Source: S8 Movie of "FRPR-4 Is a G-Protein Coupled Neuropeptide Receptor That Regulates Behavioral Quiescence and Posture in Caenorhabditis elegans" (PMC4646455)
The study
The authors test the receptor FRPR-4 and candidate peptide ligands, including those encoded by flp-13, in cultured cells and in living worms, using mutants and overexpression, and score quiescence and crawling posture.

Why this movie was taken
It belongs to a set of movies of single worms of different genotypes used to compare body posture during crawling. It shows one first-day adult of strain SJU47, labelled in the opening frame "flp-13(-);DVA>frpr-4(OE);ALA>flp-13": a flp-13(tm2427) deletion mutant, with frpr-4 overexpressed from the twk-16 promoter (DVA neuron) and flp-13 put back under the ida-1 promoter (ALA neuron). The worm is on agar without bacteria (unseeded plate). Single panel, monochrome transmitted-light view through a stereomicroscope; the strain carries fluorescent markers but no fluorescence is shown. Played at 8 times real speed; no clock or scale bar. The paper does not identify the other marks on the agar.

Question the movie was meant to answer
What body posture does a worm of this genotype show while crawling, and how deep are its body bends?

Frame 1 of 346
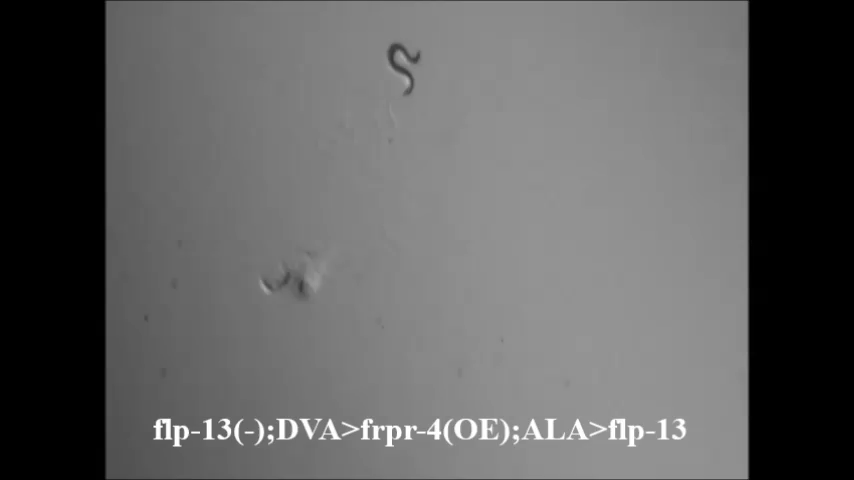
The system is the worm's crawling circuit. In C. elegans, cholinergic motor neurons contract body-wall muscle on one side while GABAergic neurons relax the opposite side, and alternating dorsal and ventral bends travel along the body to push against the agar. From other work, DVA, a single tail interneuron with a process running the length of the nerve cord, senses body stretch and adjusts bend depth, partly by releasing NLP-12 peptides that enhance motor output. ALA, a head neuron, releases FLP-13 peptides that promote quiescence after cellular stress.

Here DVA carries extra FRPR-4, a G-protein-coupled receptor, and the flp-13 deletion is offset by a transgene intended to supply the peptide from ALA. The movie tests whether peptide from that source, probably diffusing over a distance, can act through FRPR-4 in DVA to change posture. The ida-1 promoter is also active in other neurons, so the source may not be ALA alone.

The worm now holds a tight S, with strongly curved opposing bends that shorten its end-to-end span, so dorsal and ventral muscles are contracting strongly in different body regions. Such depth would fit exaggerated bending, but one frame cannot separate it from a turn, or show whether the worm is crawling. A faint groove just beyond its lower end may be its track.

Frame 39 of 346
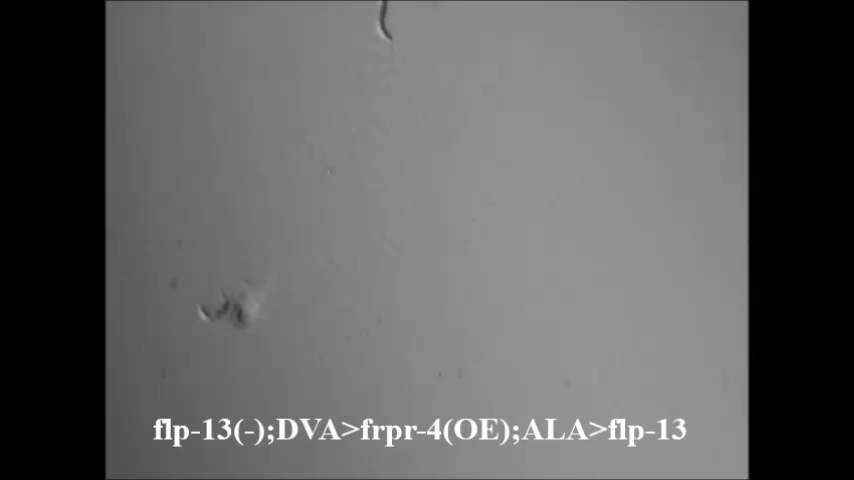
The worm is crawling, so the tight S of the first frame belongs to a locomotor wave and not to a single turn. As it advances, strong opposing bends persist along the body while each stretch swings to the other side, as expected when dorsal and ventral muscles contract alternately in a travelling wave. Progress is steady, with no visible pause or reversal until the leading end leaves the view. The faint wavy groove left behind supports the earlier guess that the first groove was its track.

The deep bends therefore coexist with effective propulsion: the circuit still coordinates the wave while probably driving each bend hard. This would fit FLP-13 acting through FRPR-4 in DVA, but this worm alone cannot establish that without the matching genotypes.

By the end only the trailing part is visible, probably the tail, and its gentle curve cannot be read as shallower bending. The agar mark shifts because the plate was moved, so distance must be judged against it.

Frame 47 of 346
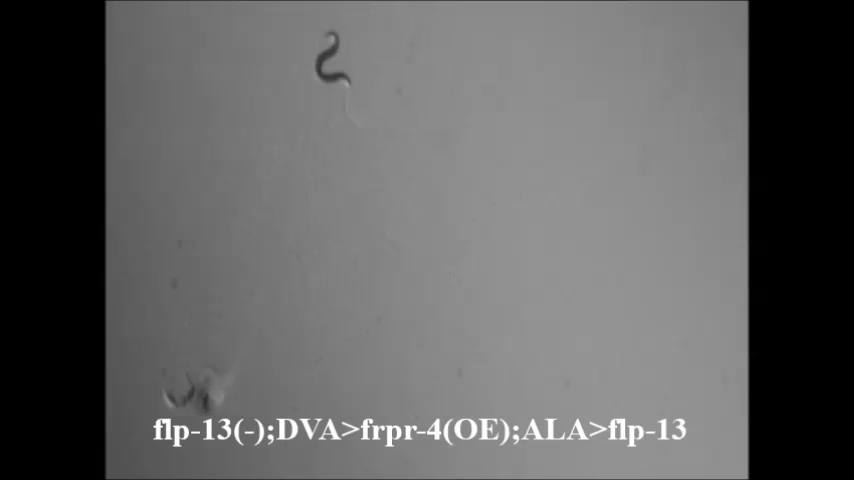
The crawling circuit keeps driving forward movement with deep bends. The worm is back in view because the plate was moved, yet measured against the agar mark, its trailing end still advances by a fraction of a body length and lays a fresh groove behind it. That groove supports the reading of this end as the tail.

With the whole body visible again, the midbody forms a broad, nearly U-shaped bend, flanked by opposite curves toward the head and tail. The tail, nearly straight partway through, swings to one side as the wave reaches it. Opposing muscle groups are therefore still being recruited in sequence, and the gentle tail curve seen earlier was one phase of the wave, not a loss of bend depth.

The folded body spans only about two-thirds of its own length. In the paper's companion wild-type film, the crawling worm typically spans about nine-tenths, so these bends are deep by comparison, though that is one worm of each kind. Greater motor drive or altered stretch feedback through DVA would fit. The worm shows no sign here of ALA-type quiescence, although FLP-13 action on DVA remains an inference.

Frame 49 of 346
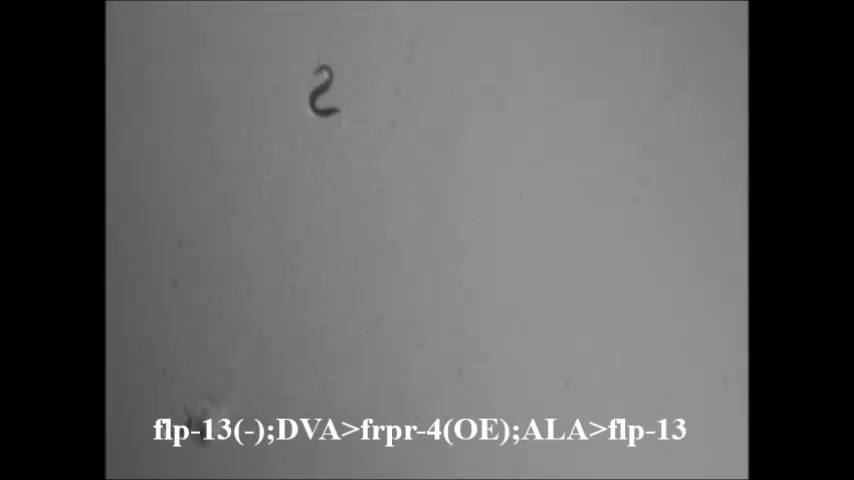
The bending wave is running off the tail while the head end deepens its next bend, so the forward-crawling circuit keeps its head-to-tail order. The tail tip, which curved away from the midbody bend a moment ago, is now drawn into line with it, so that one bend continues to the end of the body. Muscle on the tail's previously contracted side has probably relaxed as the opposite side contracted. At the head, the hook tightens, keeping the worm in a compact S.

Most of the worm's displacement comes from the plate being moved. Against the agar mark, the body makes only a slight advance, in keeping with so short an interval. Deep curvature has now persisted at both ends as the phase shifts, which favours strong bending along the whole body over a local head turn. Nothing here yet separates extra motor drive from altered DVA stretch feedback.

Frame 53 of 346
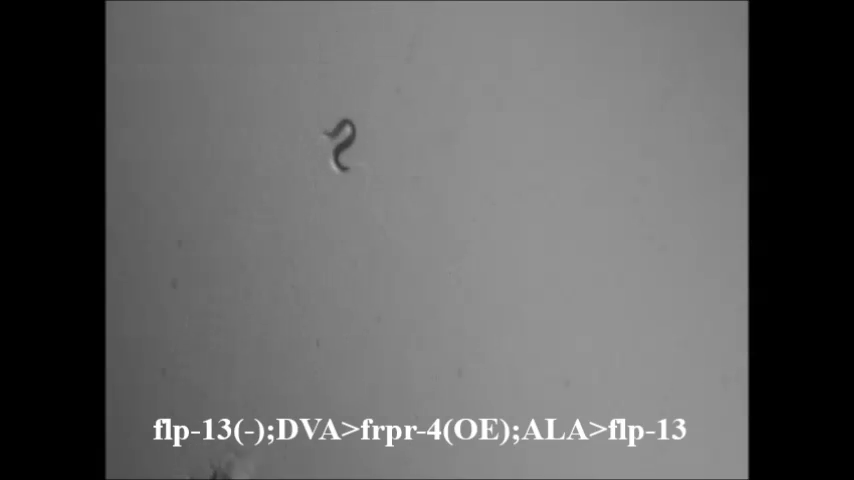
The worm starts a new bend at the head while the older bends pass back along its body, so the head-to-tail wave continues through another phase. The head extends beyond its hook, and its tip then turns the opposite way. Muscle on the formerly relaxed side of the head has probably taken over, although dorsal and ventral cannot be told apart here.

Measured against the agar marks, head and tail each advance by roughly a sixth of a body length, while the two large bends stay nearly fixed on the agar. The worm is therefore sliding forward through its own curves with little slip: the tail is drawn into the lower bend and leaves a faint groove where it had been.

The fresh head bend shows that the deep S is being renewed and is not a frozen posture. That would fit DVA setting bend depth without disrupting wave order, but this worm cannot show that FLP-13 is responsible.

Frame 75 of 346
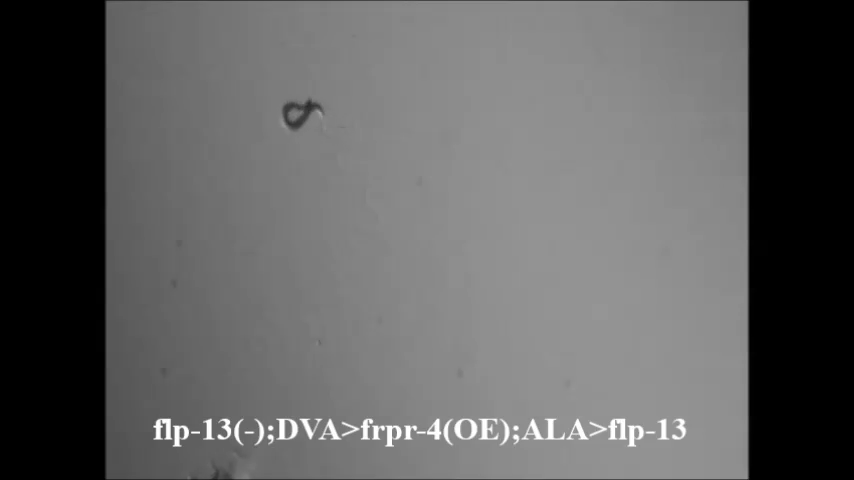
The head bend deepens until the worm closes on itself, the strongest bending so far. The circuit first completes another ordinary alternation: the head curls to one side, its bend passes backward, and the body opens into a longer, shallower wave. The head then swings to the opposite side and keeps curling, until the front of the body loops round to touch or cross the midbody. The tail still follows forward, over a plate that now stays still, and no reversal comes first.

Muscle on the inside of the loop has probably contracted for longer or harder than in the previous half-cycle, before the opposing side could end the bend. That would fit weakened stretch feedback or greater motor drive through DVA. An omega turn, which worms use to change direction, could look the same; the exit heading should help decide.

The opening beforehand refines the earlier notes: deep curvature recurs, but its depth varies from bend to bend.

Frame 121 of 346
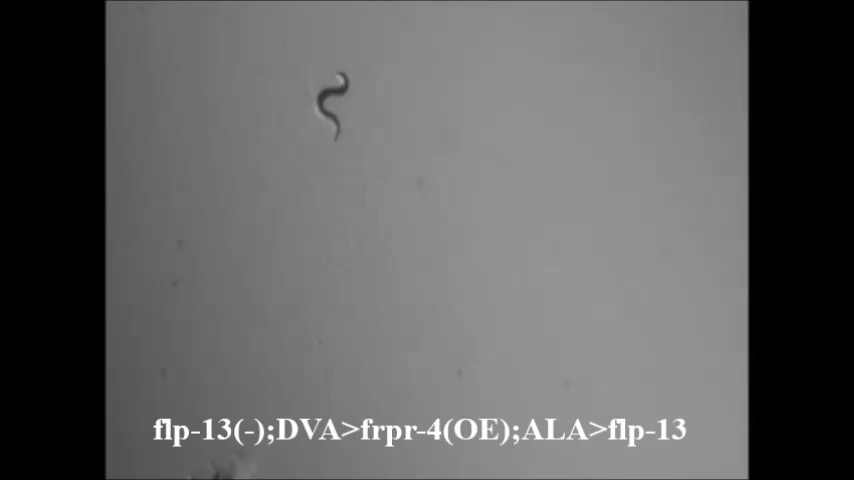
The worm keeps crawling forward but turns almost in place, because bends toward one side of its body repeatedly close into loops. The head leaves the first loop and bends the opposite way, then coils round to the midbody again. After another opposite bend it loops a third time and emerges along a new heading. The tail follows the loops forward, leaving a groove where it had lain, with no visible reversal.

All three loops appear to curve toward the same body side, about once per bending cycle, with deep but open bends between them. A single omega turn is therefore a poor explanation, though a run of steep turns remains possible. The wave generator still alternates, but one side probably contracts longer or harder before its opponent takes over, so thrust is spent on turning. Frpr-4-expressing DVA could set this through altered stretch feedback or motor drive. Whether the favoured side is ventral cannot be seen.

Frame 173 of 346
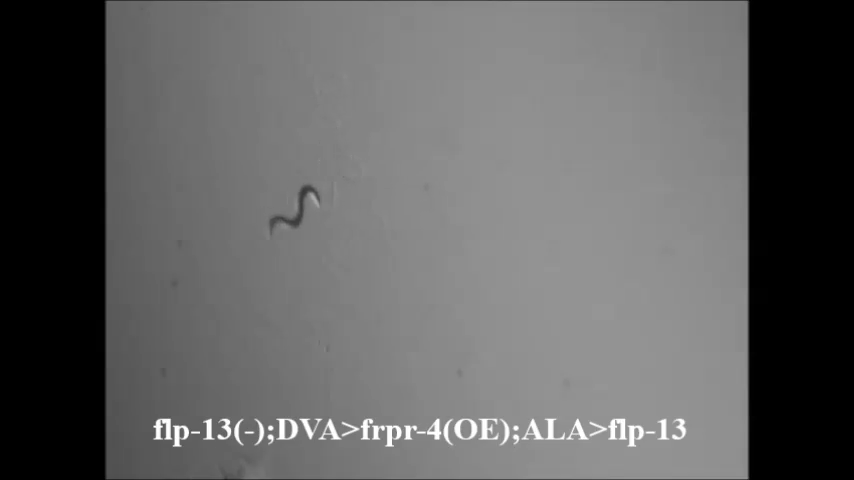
The worm shifts from turning in place to travelling, because bends on its favoured side now vary from closed to fairly open. One such bend stays open as the worm leaves its old loop. On the next, the head curls until the front of the body closes against the rear. The head escapes by bending the opposite way, and later favoured-side bends form first a deep U, then a shallower curve. The plate stays still until the very end, and the worm moves a little over one body length, with its tail sliding along the curves ahead and no visible reversal.

The new loop turns the same way as the remnant at the tail earlier, supporting a side bias. The open bends show that looping is intermittent: the favoured side no longer closes on every cycle, as it did in the preceding run of three.

The wave generator thus keeps its timing and order while bend depth fluctuates, probably through changing motor drive or DVA stretch feedback on top of head steering. Bouts of search turns on food-free agar could also contribute, so looping cannot be assigned to FRPR-4 alone.

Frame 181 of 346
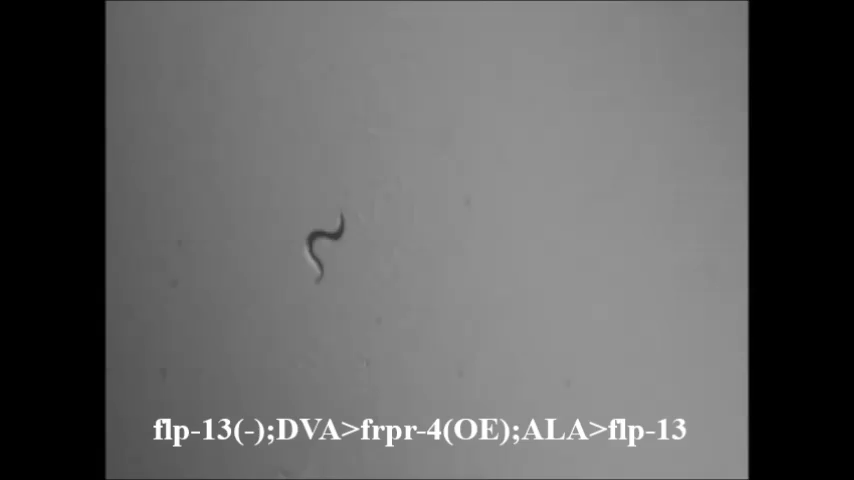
The forward-crawling circuit renews the wave without closing a loop. The leading end, identified as the head because the opposite end is drawn round the bend ahead of it and leaves a short groove, reaches forward and deepens its hook into a broad C. Its tip then turns the opposite way and starts the next bend, so muscle on the opposing side of the head has probably taken over.

The C curves away from the side on which the earlier loops closed. Its staying open therefore repeats what the bends between loops did, and does not show that favoured-side looping has stopped; the favoured side is only now being recruited again at the head tip.

The plate is moved again, but relative to marks that move with it, the middle bends stay nearly in place while head and tail advance by about a third of a body length, so thrust is transmitted with little slip.

Deep but open bending on this side fits strong drive to both sides, with something extra needed to close a loop on the other. FRPR-4's contribution remains unproven.

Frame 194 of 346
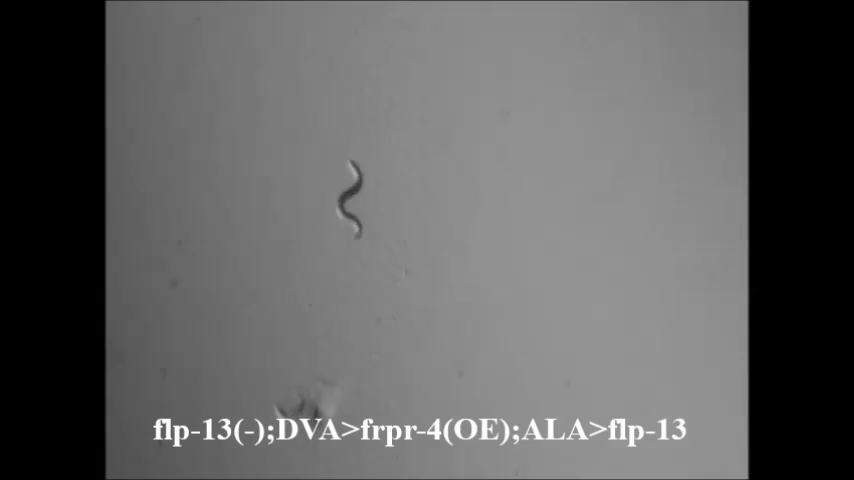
The worm crosses a full head alternation as a fairly regular travelling wave, with no loop, so dorsal and ventral muscles are handing over in time. The head swings one way, curls back the other way into a hook, and then starts a third bend at its tip. Meanwhile the earlier broad C runs off the tail, which is drawn into it and briefly leaves a groove, supporting the head-tail identification.

The plate is again moved, but relative to a small mark moving with it, the worm advances by roughly two-fifths of a body length on a fairly straight course. The bends are still marked, but the new ones are shallower than the C, and the body stretches out as they pass back.

Successive bends to opposite sides are now similar in depth, so the side bias is weak for this cycle. If FRPR-4 in DVA raises bend depth, its effect is probably variable or modulated by head steering; a steady, maximal drive is unlikely.

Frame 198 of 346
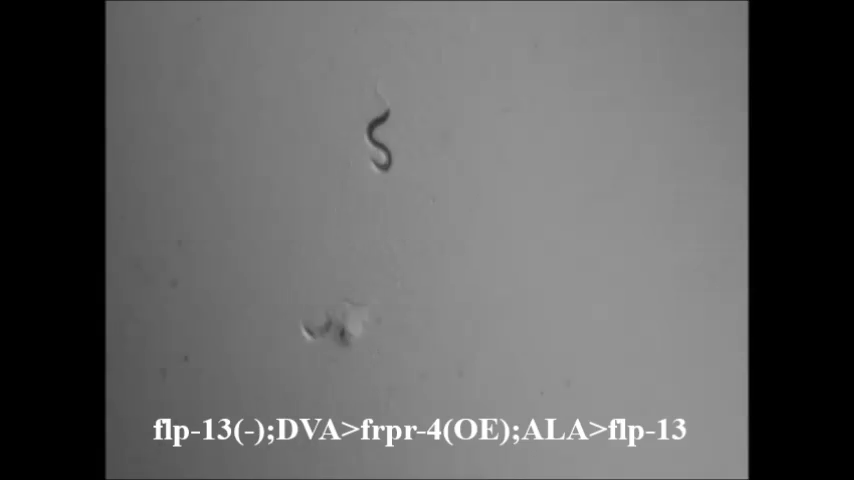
The head bend that had only begun at the tip now deepens into a tight hook on the favoured side, so the worm returns to strong curvature straight after a shallower cycle. The head tip turns sideways and then back toward the tail, leaving a U that is still open and shortening the end-to-end span. Muscle on the inside of the hook is probably still contracting before its opponent takes over. This may be the start of another loop or a deep bend that will stay open.

The plate is being moved, but relative to the agar marks the midbody bend stays nearly in place while the tail advances about a quarter to a third of a body length, leaving a groove where it lay. Curling at the head therefore does not halt propulsion behind it. Depth changing this quickly between half-cycles fits fluctuating head steering on top of any FRPR-4 effect in DVA. It does not exclude a steady receptor effect: worms that constantly overexpress the DVA peptide NLP-12 also bend to widely varying angles and coil only at times (PMC4148232).

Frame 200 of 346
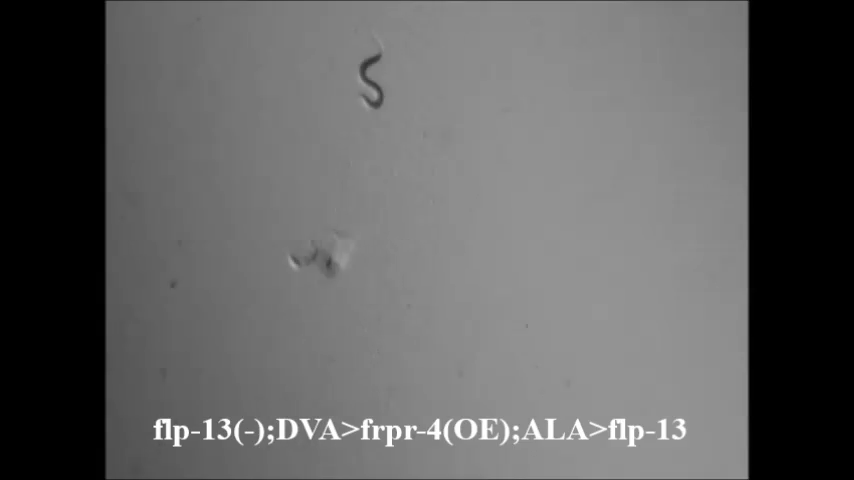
The worm keeps its compact S and feeds more of its body into the existing curves, while the head hook stays an open U. The head reaches only slightly farther around the hook, and the gap to the midbody does not visibly close. Inner-side muscle at the head is therefore probably still holding the bend, so the start of a loop is not confirmed, though the half-cycle is unfinished.

Most of the displacement comes from the plate being moved. Relative to nearby agar marks, the tail advances only about a tenth of a body length, with a groove just behind it, and the rear bend now lies closer to the tail tip. Wave order and thrust thus continue behind the hooked head.

Deep bends persist at both front and rear, as strong drive along the body would produce, but this short interval cannot separate head steering from an FRPR-4 effect through DVA.

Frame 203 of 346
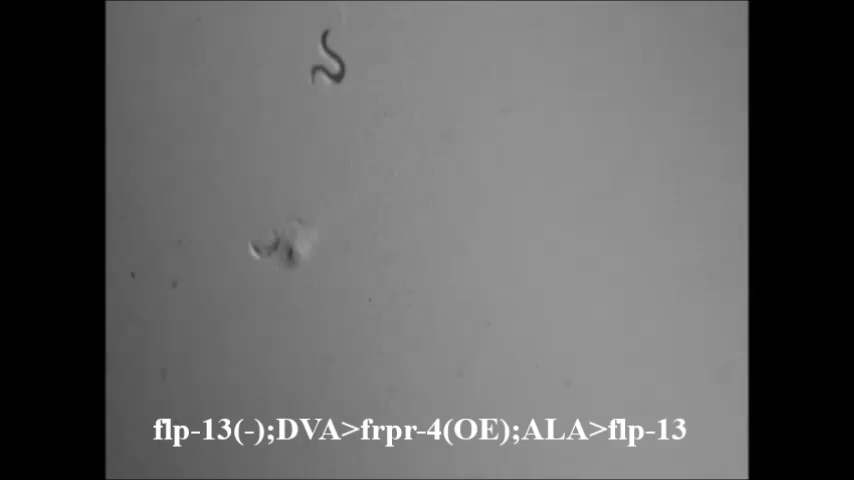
The head circuit ends the deep half-cycle before it becomes a loop. The head extends past the open U, curves over, and its tip then turns back the opposite way, starting the next bend. Muscle on the formerly relaxed side of the head has probably taken over, which settles the question left open by the hook: this was a deep bend, not the start of a loop.

The plate moves again, but relative to a small mark near the worm, which is a better guide than the distant large one, the midbody curves stay nearly in place. Head and tail each advance by roughly a sixth of a body length. The tail, formerly turned aside, is drawn into line as the rear bend runs off its tip, and a faint groove remains beyond it.

Deep curvature can thus coexist with prompt side switching. That would fit greater bend depth through FRPR-4 in DVA without loss of alternation, though this worm alone cannot identify the cause.

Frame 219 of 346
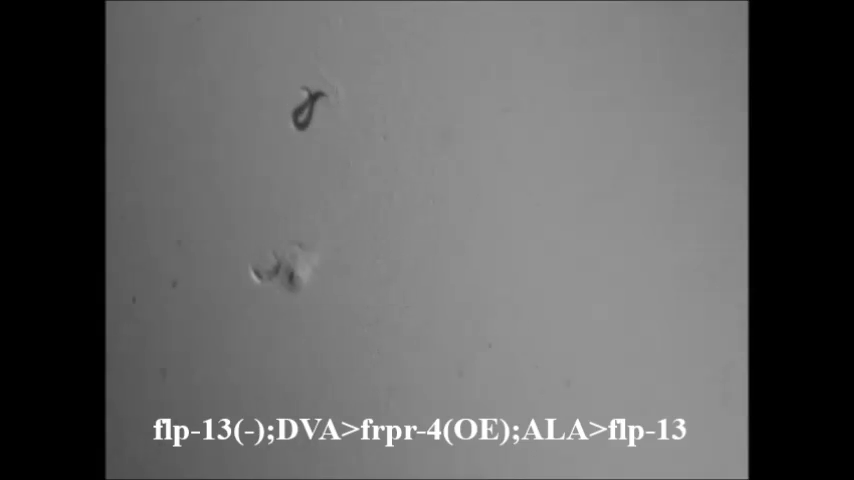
The head circuit finishes the bend begun at the previous tip-turn as a moderate, open one, then switches sides and carries the following bend through to a loop. Looping thus returns one cycle after the U that stayed open. The head first extends past the moderate bend, then hooks the other way and curls tightly until it meets the body. The loop then widens as more of the body feeds into it, and the head lies against the rear body with its tip apparently turned the other way, though crossing and touching cannot be told apart here.

The tail keeps following the curves ahead, leaving a faint groove, so propulsion continues without visible reversal. The loop closes toward the same body side as the preceding deep U, while the bend between them stayed open, which strengthens the side bias that looked weak earlier. Inner-side muscle probably held its contraction longer this time before its opponent took over. Altered DVA feedback through FRPR-4 or a steep search turn could each produce this.

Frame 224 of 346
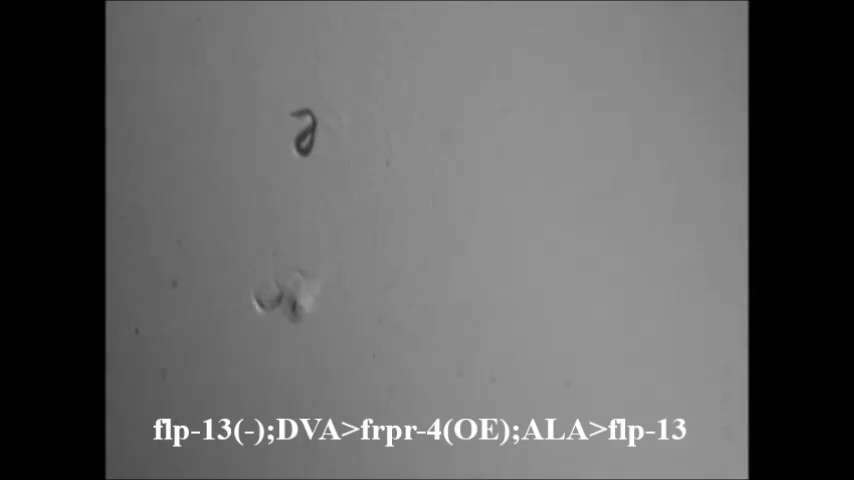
The worm crawls forward out of its loop: the head leads away while the tail is drawn in behind it. Both ends were free beyond the point where the body meets itself. The head now extends and arches into a hook, while the tail withdraws until it lies against the body, with a faint groove beyond where it projected. This confirms which end is which and shows no reversal.

Relative to the agar mark, which moves with the plate, the closed bend stays nearly in place and each end shifts by roughly a sixth of a body length. The body is therefore sliding through its own loop with little slip.

If the body is touching itself without crossing, the head hook curves opposite to the loop, so the opposing head muscle has probably taken over. The escape is thus the next half-cycle of the wave, as in earlier loops, and closing on itself does not stall the rhythm. Altered DVA feedback through FRPR-4 and a steep search turn both remain possible.

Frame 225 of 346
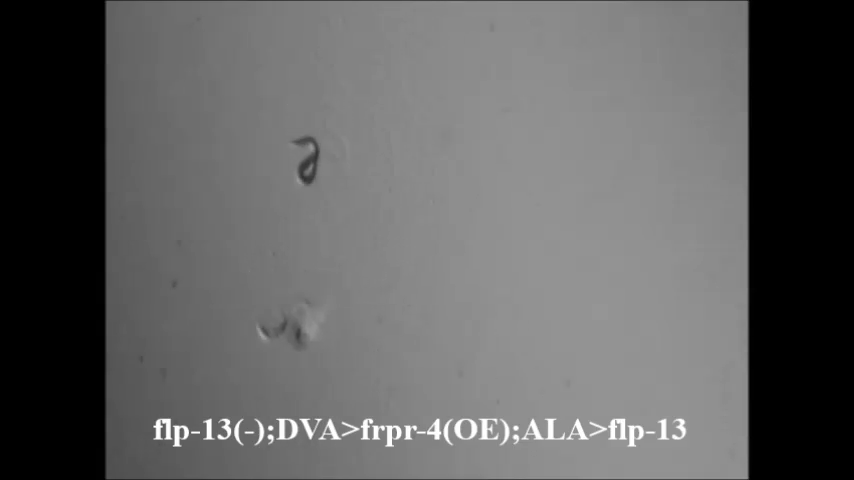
The worm keeps sliding out of its loop in the same phase of the wave, with no visible relaxation or side switch. Nearly all of its displacement comes from the plate being moved, because the large agar mark shifts with it almost equally. Measured against that mark, the closed bend stays nearly in place and the head tip reaches only about a twentieth of a body length farther along its hook, close to the limit of what can be measured here.

The loop and the opposing head hook are thus held together, so muscle on opposite sides is probably still contracting in neighbouring body regions. This weakly supports the earlier reading of an escape by forward crawling, but the interval is too short to show whether the hook will stay open, and it adds nothing on FRPR-4's role in DVA.

